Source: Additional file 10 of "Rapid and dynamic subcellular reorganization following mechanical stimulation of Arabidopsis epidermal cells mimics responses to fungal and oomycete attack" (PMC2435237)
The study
The authors touch the surface of living Arabidopsis thaliana cotyledons with a fine glass or tungsten microneedle. They film GFP-tagged actin, microtubules, endoplasmic reticulum or peroxisomes in the epidermal cells, to test whether gentle pressure alone, without a pathogen, affects the inside of the cell.

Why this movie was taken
It is the peroxisome part of the series. The plant expresses PTS-GFP, which labels peroxisomes (green). An epidermal cell is touched with a tungsten needle (tip 1-2 µm wide). The needle is not fluorescent and blocks the view of organelles behind it; its tip may show as a line of reflected light. In the related figure the needle is marked at the top of the image. Single panel; confocal microscope, 63x objective. Each image is a projection of three optical sections through the cytoplasm under the outer cell wall. There are 43 images, stated to be about 15 s apart, starting at touch and covering 14 min (the stated interval and total do not match exactly). Playback is about 100 times real time. No clock, scale bar or labels are visible in the first and last frames.

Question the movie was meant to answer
Does the distribution or movement of peroxisomes change after the cell is touched, and if so, when and where?

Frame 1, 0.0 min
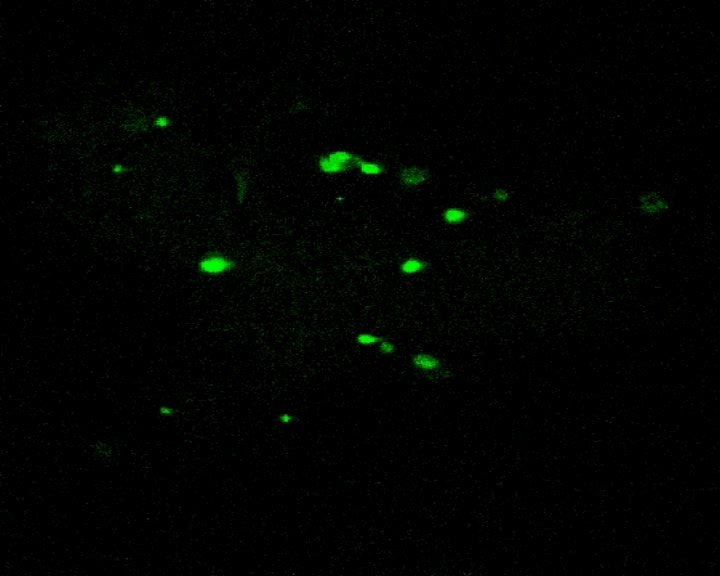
A cotyledon epidermal cell keeps most of its volume in a central vacuole, so its cytoplasm is a thin layer pressed against the wall, crossed by strands. Peroxisomes ride in that layer. PTS-GFP carries a targeting signal that gets it imported into their matrix, so each spot reports an organelle rather than the cytoplasm around it. In other work, plant peroxisomes travel mainly along actin filaments, driven by myosin, alternating fast runs with pauses. They house fatty-acid β-oxidation, which feeds a young cotyledon, and hydrogen peroxide-handling enzymes such as catalase, and they gather at sites of fungal attack. The needle asks whether pressure alone is enough to redirect this traffic.

At the moment of touch, the peroxisomes are scattered through the outer cytoplasm with no single focus. Roughly a dozen are distinct; a few lie close together, including a tight group in the upper middle, and the dimmer, diffuse ones probably sit at the edge of the imaged depth. The elongated spots may be organelles moving during the scan, but one frame cannot show that. The faint tapered streak may be light reflected from the needle tip, though a blurred organelle is possible. Cell borders are unlabelled, so some peroxisomes may belong to neighbouring cells. This is the baseline for any later accumulation.

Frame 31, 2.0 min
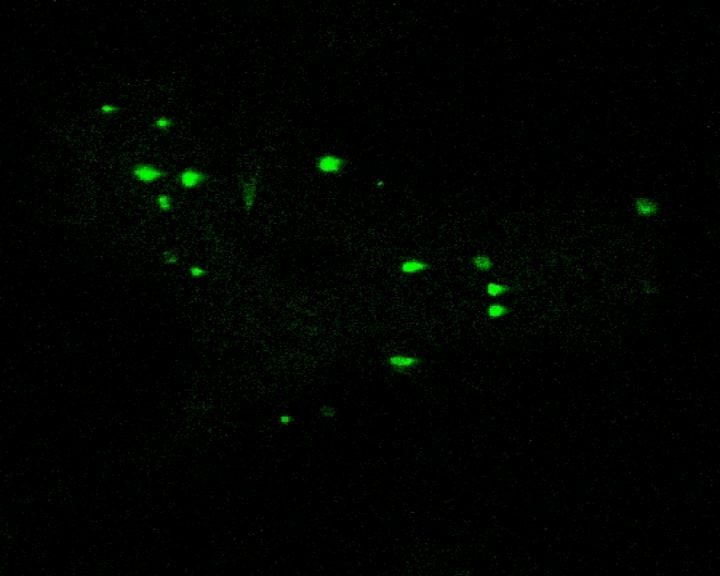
Two minutes into contact, the cell is still moving its peroxisomes, with no sustained gathering at the needle. The faint tapered streak has held its place while organelles moved around it, so it is very probably the needle tip rather than the blurred organelle I allowed for earlier.

Peroxisomes behave in two ways. Some barely move, including one near the cell centre and a dim one far from the tip, as if tethered or off an active track. Others change place between successive images, too fast to follow individually. Several lined up below the centre at about 1 min and had dispersed some 20 s later. Their repeated diagonal alignment between there and the area below the tip suggests a shared route, probably an actin bundle, though actin is unlabelled here.

The upper-middle group thinned to one large spot, while a few peroxisomes appeared beside the tip, one staying since about 1 min. That could be early retention, but chance pauses in normal traffic explain so few equally well.

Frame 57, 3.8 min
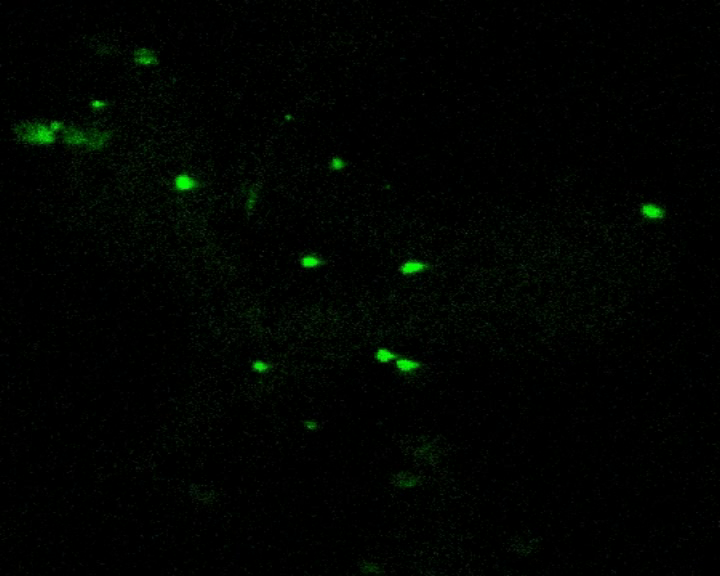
The cell is still running peroxisomes past the needle rather than capturing them. The large upper-middle spot held until about 2.7 min, then two close peroxisomes appeared on its tipward side. By 3.2 to 3.5 min a loose string lay just beyond the tip and further left, and now a blurred group sits at the far left. This sequence suggests a convoy moving leftward along one track, probably myosin-driven on an actin bundle, although individual identities are inferred between images. The blur could be motion during the scan or organelles leaving focus.

The group beside the tip has meanwhile dwindled to the one peroxisome that stayed there. This weakens the case for early retention, since similarly static peroxisomes persist at the cell centre and far from the tip. One newcomer below the tip and another lower down have also paused, still too few to indicate recruitment. If the touch signal is already acting, it has not yet overridden ordinary traffic.

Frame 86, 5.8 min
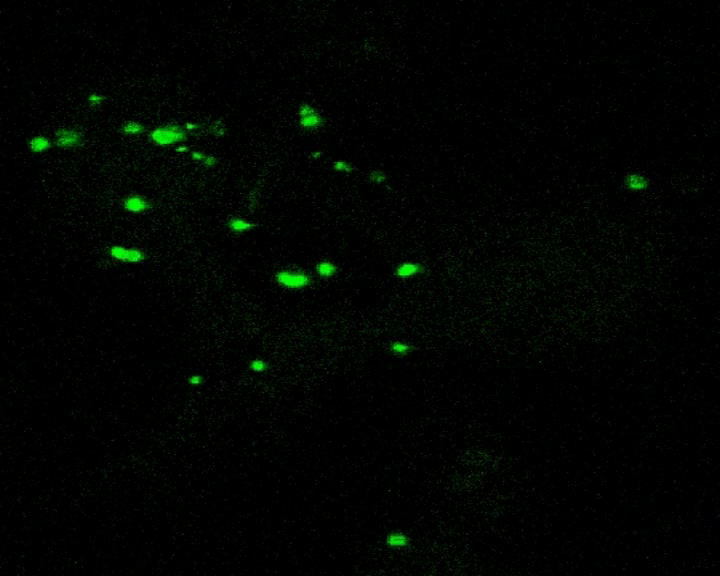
The cell may now be starting to hold peroxisomes near the contact site, the first hint of a touch effect. The close pair below the centre travelled together toward the tip between 3.8 and 4.5 min, stopped beside the peroxisome already paused there, and has stayed for over a minute. They overlapped as one large spot, but its elongated outline now suggests neighbours rather than fusion.

The peroxisome long parked beside the tip left its place after 4.4 min and shifted toward the tip in short steps. One now sits just below the tip, possibly the same organelle. By 5.4 to 5.8 min others appeared to its left, and a cluster of large and small spots formed on the upper left.

Actin-myosin delivery followed by local tethering or slowed transport would probably produce this. The upper-left cluster is too new to distinguish from a passing convoy, and organelles entering the imaged depth could raise the count. The central static peroxisome has shifted only slightly, but the distant one was missing from about 4.1 to 5.1 min, and one has since appeared close to its old place. Long pauses away from the needle are therefore also reversible, and any capture near the tip must outlast them to count.

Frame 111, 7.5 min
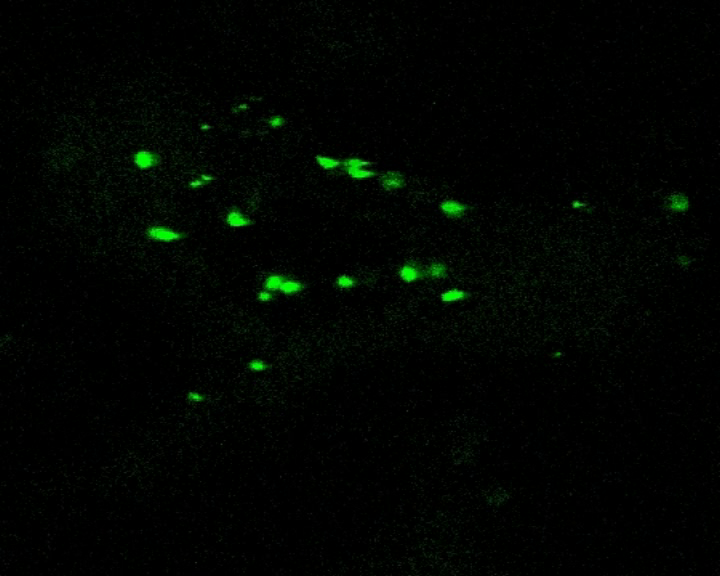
The cell is retaining a few peroxisomes just below the needle tip while most others keep moving, so the case for local retention is somewhat stronger. The peroxisome at the tip has stayed and, since about 6.7 min, looks larger, perhaps because another has docked or it has turned or come into focus. The group below and to its right loosened and reshuffled at 6.7 min, but now holds three peroxisomes slightly nearer the tip. One of the two large peroxisomes to the left crept toward the tip, then slowed after about 6.9 min. Such short shifts would fit tethering or intermittent myosin pulling.

The upper-left cluster now looks like temporary traffic: it tightened at 6.7 min, then dispersed, leaving one large spot. A string that was far to the right at 7.2 min probably ran leftward and now trails back from near the needle, so long-range delivery appears intact. The central peroxisome remains parked, joined by two neighbours, so pausing is not unique to the contact site.

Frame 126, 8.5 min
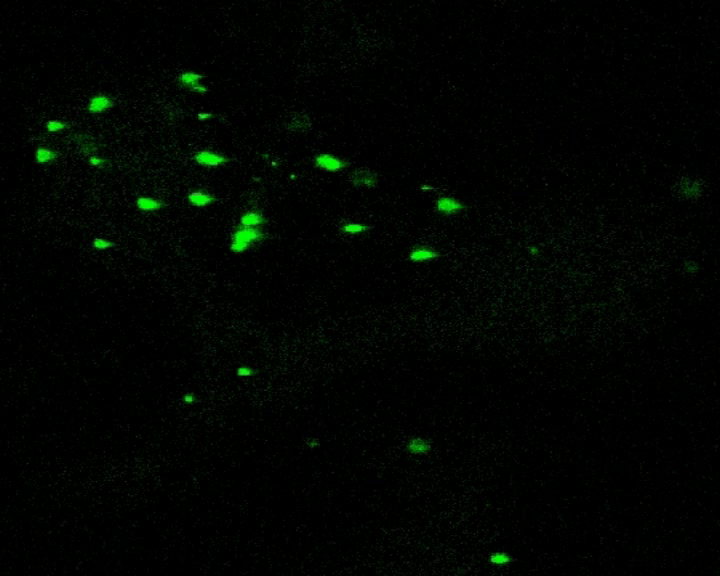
The cell is now drawing peroxisomes up to the contact site and keeping them there, the strongest sign of local accumulation so far. The one at the tip has stayed, while the three below it broke formation. By 7.8 min one had advanced toward the tip, by 8.2 min a large peroxisome sat directly beneath it, and now several overlap in a compact cluster. This stepwise approach suits short myosin-driven runs on actin that end in tethering or slowed transport, although identities between images are inferred and some successive images repeat, so brief pauses are unreliable.

More peroxisomes also occupy the cytoplasm to the left of the needle, so my reading of that group as merely temporary looks too dismissive. The group near the cell centre has thinned, perhaps supplying the contact area, and the string from the right has broken up. Even so, one peroxisome right of the tip and two at the lower left barely move, and others appear far below, possibly in another cell, so recruitment is partial.

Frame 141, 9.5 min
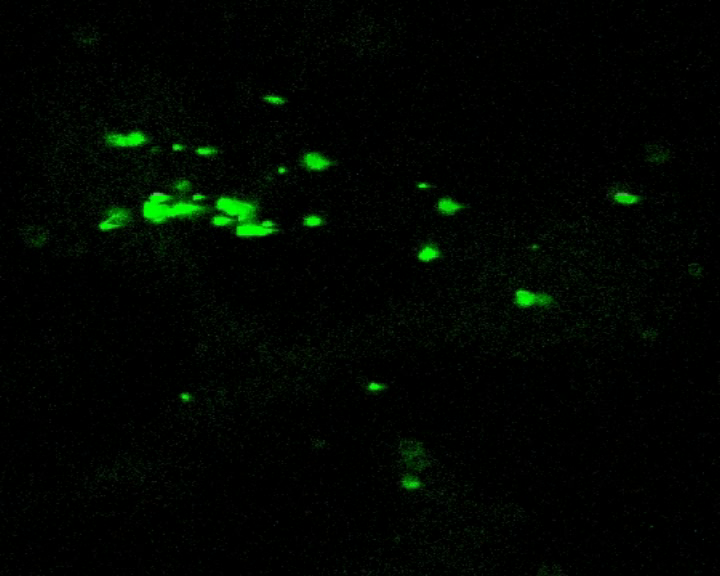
The cell is now gathering peroxisomes into a dense band beneath and to the left of the contact site, turning local retention into clear accumulation. Peroxisomes scattered on the left first formed a loose arc leading to the group under the tip. By 9.2 min they had drawn into two large aggregates, and now these nearly join that group. The upper-left cytoplasm has lost several peroxisomes, but the PTS-GFP signal lost there is only about a quarter of what the band gained. Redistribution from the visible neighbourhood is therefore a minor source, and most arrivals probably came from cytoplasm outside the imaged depth or field.

Myosin-driven delivery along actin converging on the site, followed by tethering or slowed transport, would probably produce this; cytoplasm thickening there could also carry peroxisomes in. The large shapes are probably crowded organelles overlapping in projection rather than fused ones.

Recruitment remains selective: two peroxisomes to the right and a small one at the lower left stay parked. New arrivals on the right, one advancing from below, show that traffic continues elsewhere. The focus is broader than the compact cluster I described under the tip.

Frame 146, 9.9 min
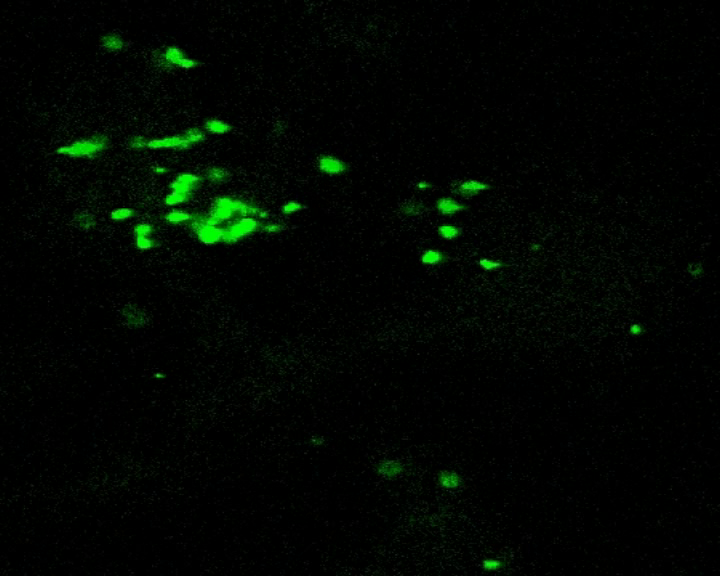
The cell is keeping a core of peroxisomes beneath the contact site while those around it stay mobile. In one imaging step, the aggregate left of the core broke into several separate spots, while the core stayed in place and repacked into a tighter, partly ring-shaped cluster. That breakup supports crowding rather than fusion, and makes the continuous band I described a passing arrangement around a more durable core. Weak or reversible tethering, with myosin still pulling on some organelles, would probably explain this.

Supply has not run out. A streaked row, probably a convoy on an actin bundle, now lies above the core, and more peroxisomes have appeared at the upper left, by transport or by entering focus. On the right, newcomers have joined the two parked peroxisomes while others farther out have gone, so a second, looser gathering persists away from the needle. The small lower-left peroxisome I called parked has shifted or been replaced, so not all those outside the core are immobile.

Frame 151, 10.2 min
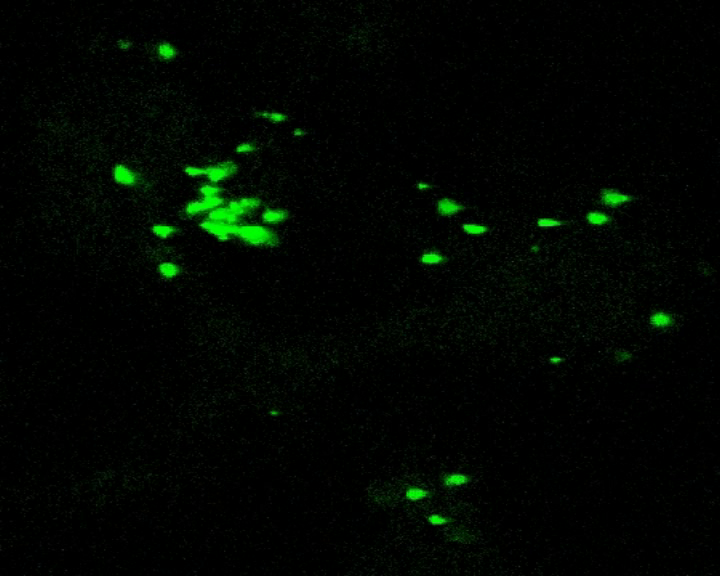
The cell is holding its peroxisomes together at the contact area, and the cluster now extends upward as some nearby organelles apparently join it. The streaked row above the core and most of the separate spots to its left are gone, while a continuous chain now links the core to peroxisomes above it. Short myosin-driven runs into a tethering or slow zone would probably produce this. The core's PTS-GFP signal rose by more than a quarter, but that gain is less than half of what the row and left side lost, so many of those organelles probably left along their track or dropped out of focus. The ring-like packing has already rearranged, so it was a passing arrangement inside a persistent core.

Small peroxisomes lie in a loose diagonal above and to the right of the cluster; one image cannot show whether they are arriving or leaving. On the right, three keep their places while others have moved or been replaced, and new ones appear farther out. The response therefore remains local: the cell has not halted traffic elsewhere or drawn in every peroxisome.

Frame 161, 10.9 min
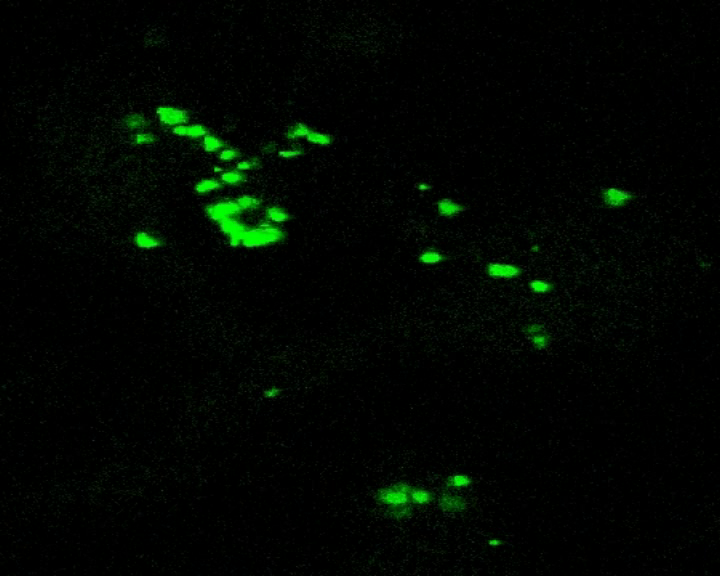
The cell is holding its core of peroxisomes at the contact area while reorganising the traffic that meets it. The core's lower edge and the peroxisome on its right flank have stayed in place. The chain above first stretched up and to the right in single file; by 10.9 min a straight row ran to the upper left, leaving a separate small group at the upper right. Peroxisomes switching between actin bundles that converge here, or one bundle swinging, would probably produce this, though the row could be arriving or leaving. The left flank has fallen from three separate peroxisomes to one, so some may have joined.

The core again curves around a dark centre, so I was too quick to call the ring merely passing: peroxisomes may be ringing the contact point, or the needle may be hiding those behind it.

On the right, the three parked peroxisomes have not moved, while others farther out were rearranged, so transport elsewhere continues.

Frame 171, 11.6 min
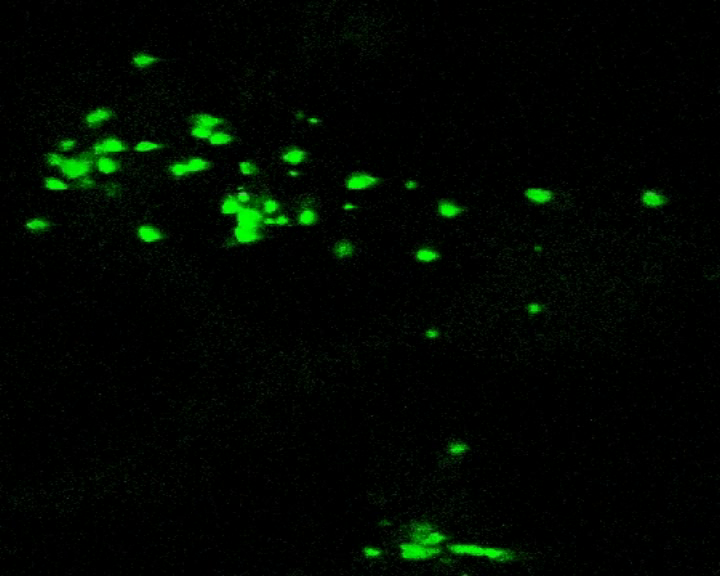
The cell now has many more peroxisomes in view on the contact side, spread loosely around a smaller core that still holds at the contact area. The row to the upper left first swung level and linked with the upper-right group, as if one actin bundle were shifting or two were joining. By 11.6 min that row had broken up, leaving a loose crowd farther to the upper left and scattered pairs between it and the core. The core gave up only about a sixth of its PTS-GFP signal, while the surrounding cytoplasm gained several times that amount. Outward myosin-driven runs can therefore explain only part of the crowd, and most of it probably came from elsewhere or from deeper cytoplasm. The lowest group, possibly in another cell, brightened too, so a change in imaged depth may contribute.

The core has narrowed, with small peroxisomes spread along its right side, which suggests weak, reversible tethering. Its dark centre had largely filled by 11.2 min, which weakens my idea of a ring around the contact point or hidden behind the needle.

The left-flank peroxisome and the main parked pair on the right barely moved, while others appeared between that pair and the core. Exchange is therefore selective, and one image cannot show whether the looser state will last.

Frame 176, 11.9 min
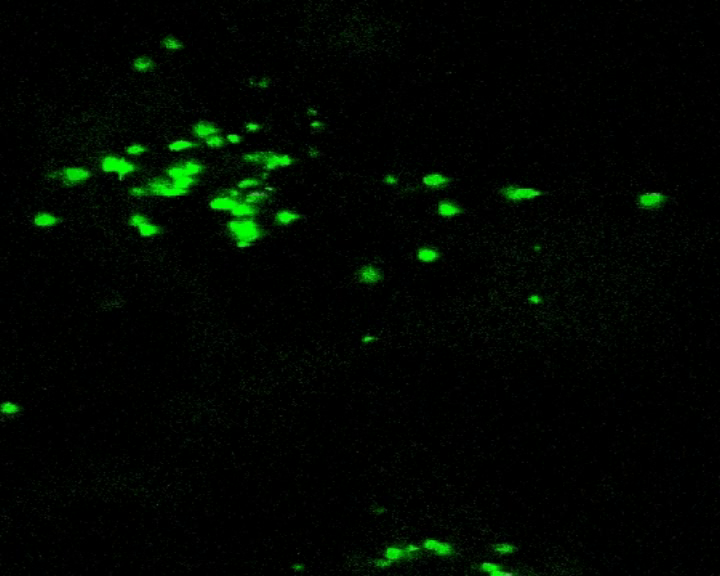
The cell is keeping its core at the contact area and has shifted some peroxisomes closer to it, so the looser state at 11.6 min has not gone on to dispersal. In one imaging step the far upper-left crowd thinned, while an elongated aggregate formed between it and the core. Inward myosin-driven runs along actin would probably produce part of this, although the pairs that lay between could have merged into the aggregate. The core's PTS-GFP signal is almost unchanged, and only about a quarter of what the outer crowd lost reappears nearer the contact, so most of that crowd probably moved away or dropped out of focus.

The core's lower part has held its place while its upper part repacked and now spreads up and to the left. A peroxisome on its right flank lies closer, and the left-flank one has gained a neighbour, fitting reversible tethering around a stable base.

On the right, the parked pair has not moved, yet peroxisomes between it and the core have shifted or gone. The lowest group, possibly in another cell, also rearranged, so the cell's general traffic continues.

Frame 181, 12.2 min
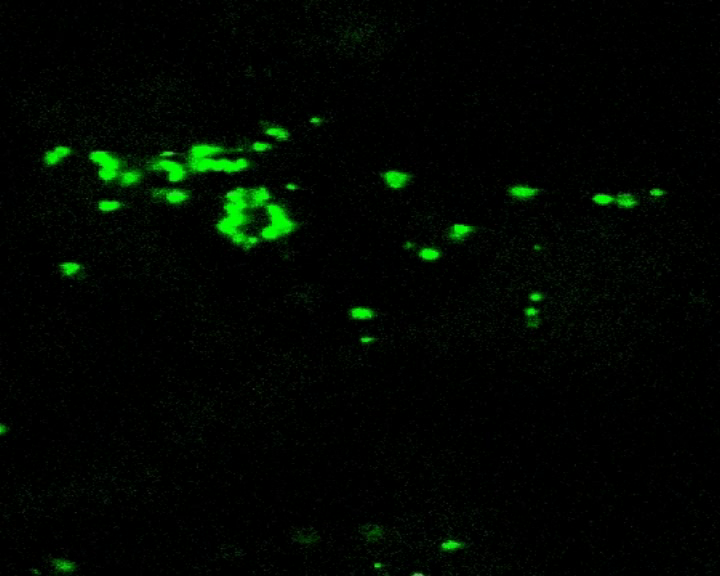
The cell has packed its core of peroxisomes into the most complete ring so far, with their signal surrounding a small dark centre at the contact area. This ring has now recurred after filling in, so at 11.6 min I discounted it too readily. The gap is only about one or two peroxisomes wide, plausibly close to the size of the needle tip. Organelles may be held around the pressed spot, perhaps by actin converging there, but the needle hiding those behind it would look similar.

Just above the core, scattered peroxisomes and the elongated aggregate have given way to a nearly level row, probably following one or more actin bundles. The right-flank peroxisome has apparently joined the ring, and the left-flank pair has left its place. All this took one imaging step, so the core is persistent but fluid.

On the right, the lower of the parked pair and a small dim peroxisome farther out hold their places, but the upper one has shifted or been replaced, so even long-parked organelles can move. The lowest group has thinned: long-range traffic continues beyond the focus.

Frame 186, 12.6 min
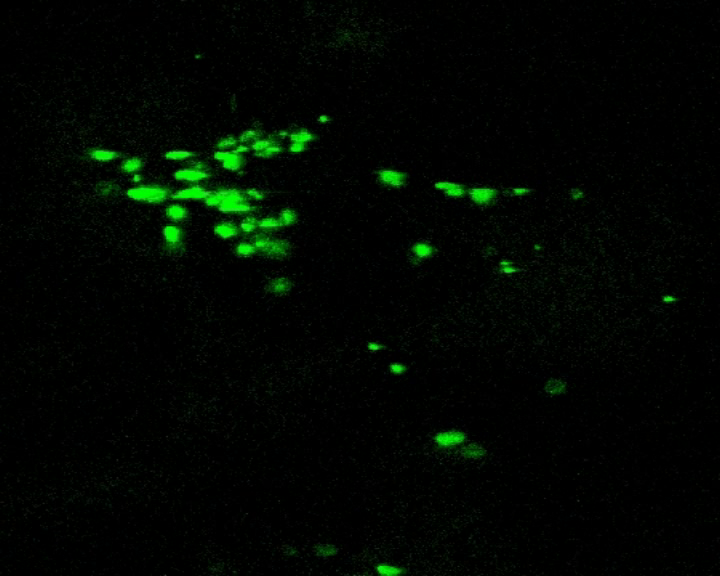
The cell has loosened its packed core without giving up the accumulation: the ring has come apart into separate peroxisomes, most still within the same broad area. Several small ones now lie across its former dark centre, so I leaned too far toward a lasting ring around the needle; passing packing fits better, and a fixed needle shadow is less likely.

The level row above has also broken up, leaving a crowd to the left of the core and many small peroxisomes to its upper right. The two outermost positions on the left are empty, while two peroxisomes now sit closer to the core's left flank, suggesting inward movement. Actin-myosin pulling against weak tethering would probably produce this reshuffling.

On the right, two peroxisomes have barely moved. A row has formed between them and more distant cytoplasm that has lost several, consistent with a convoy running toward the contact side. Others have appeared lower down, so traffic elsewhere continues.

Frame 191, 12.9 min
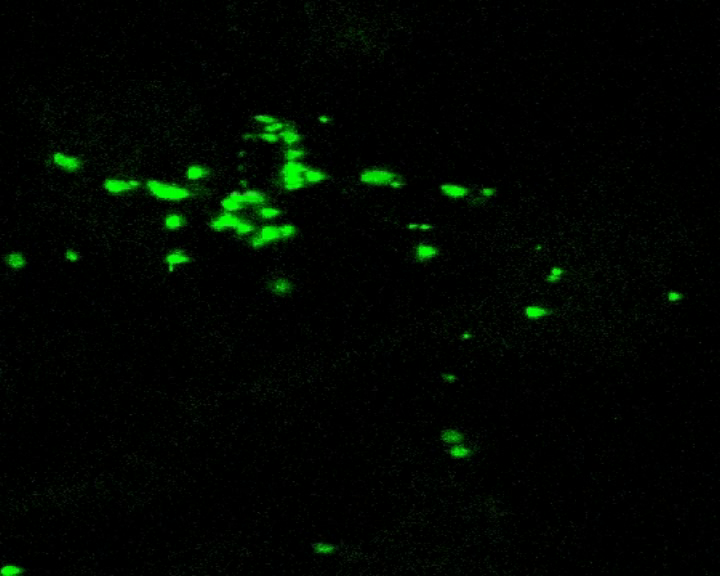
The cell is keeping its peroxisomes around the contact area while changing how they are packed there, and the accumulation now has two parts. The lower core has drawn together, while many of the small peroxisomes to its upper right, and perhaps some from the core's middle, now form a curved chain that bends down toward it. Short actin-myosin runs along a bent or shifting bundle would probably produce this. Faint dots opposite the chain give it a loop-like outline, but they could be small peroxisomes or light reflected from the needle.

The crowd on the left has spread into separate peroxisomes, and two have appeared farther out, so some may be leaving as others gather.

On the right, the row has lost its outer members and the upper parked peroxisome lies slightly nearer the core, which mildly supports the inward convoy I proposed. Its lower partner has barely moved, while a pair below has gone and others have appeared farther out, so distant traffic continues.

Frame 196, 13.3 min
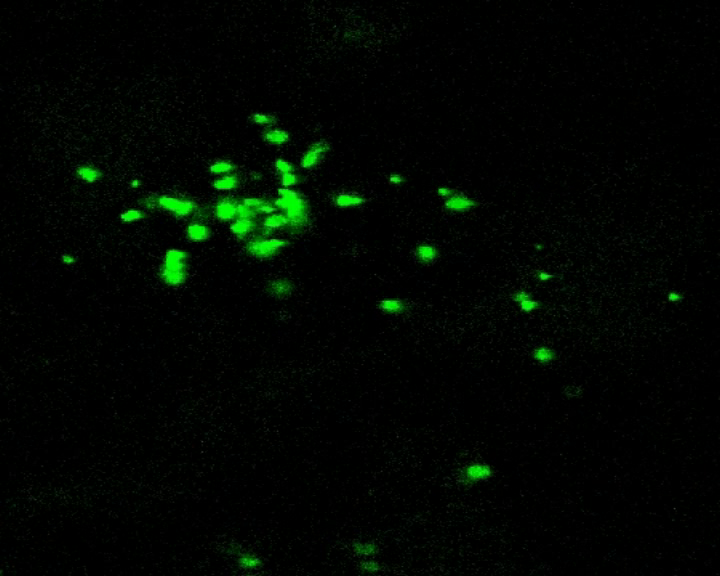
The cell is consolidating its accumulation at the contact area, so the two-part arrangement at 12.9 min was a brief stage. In one imaging step the lower, thicker part of the chain apparently moved down onto the core's right flank, while its upper part broke into separate peroxisomes that still lie close by. The loop-like outline is gone. The faint dots in it have mostly vanished and two peroxisomes lie nearby; because the dots ran close to the earlier course of the needle's reflected light, whether they were small organelles or reflection stays open.

On the left, most peroxisomes now sit slightly nearer the core and the outermost has left view, which weakens my suggestion that some were leaving. On the right, the nearest peroxisome also lies closer to the core. Inward shifts from both sides fit actin-myosin transport converging on the site, though identities are inferred across the step.

The parked peroxisome on the right has not moved, nor has the dim one below the core, probably at the edge of the imaged depth. Farther out, others were rearranged, so capture remains local.

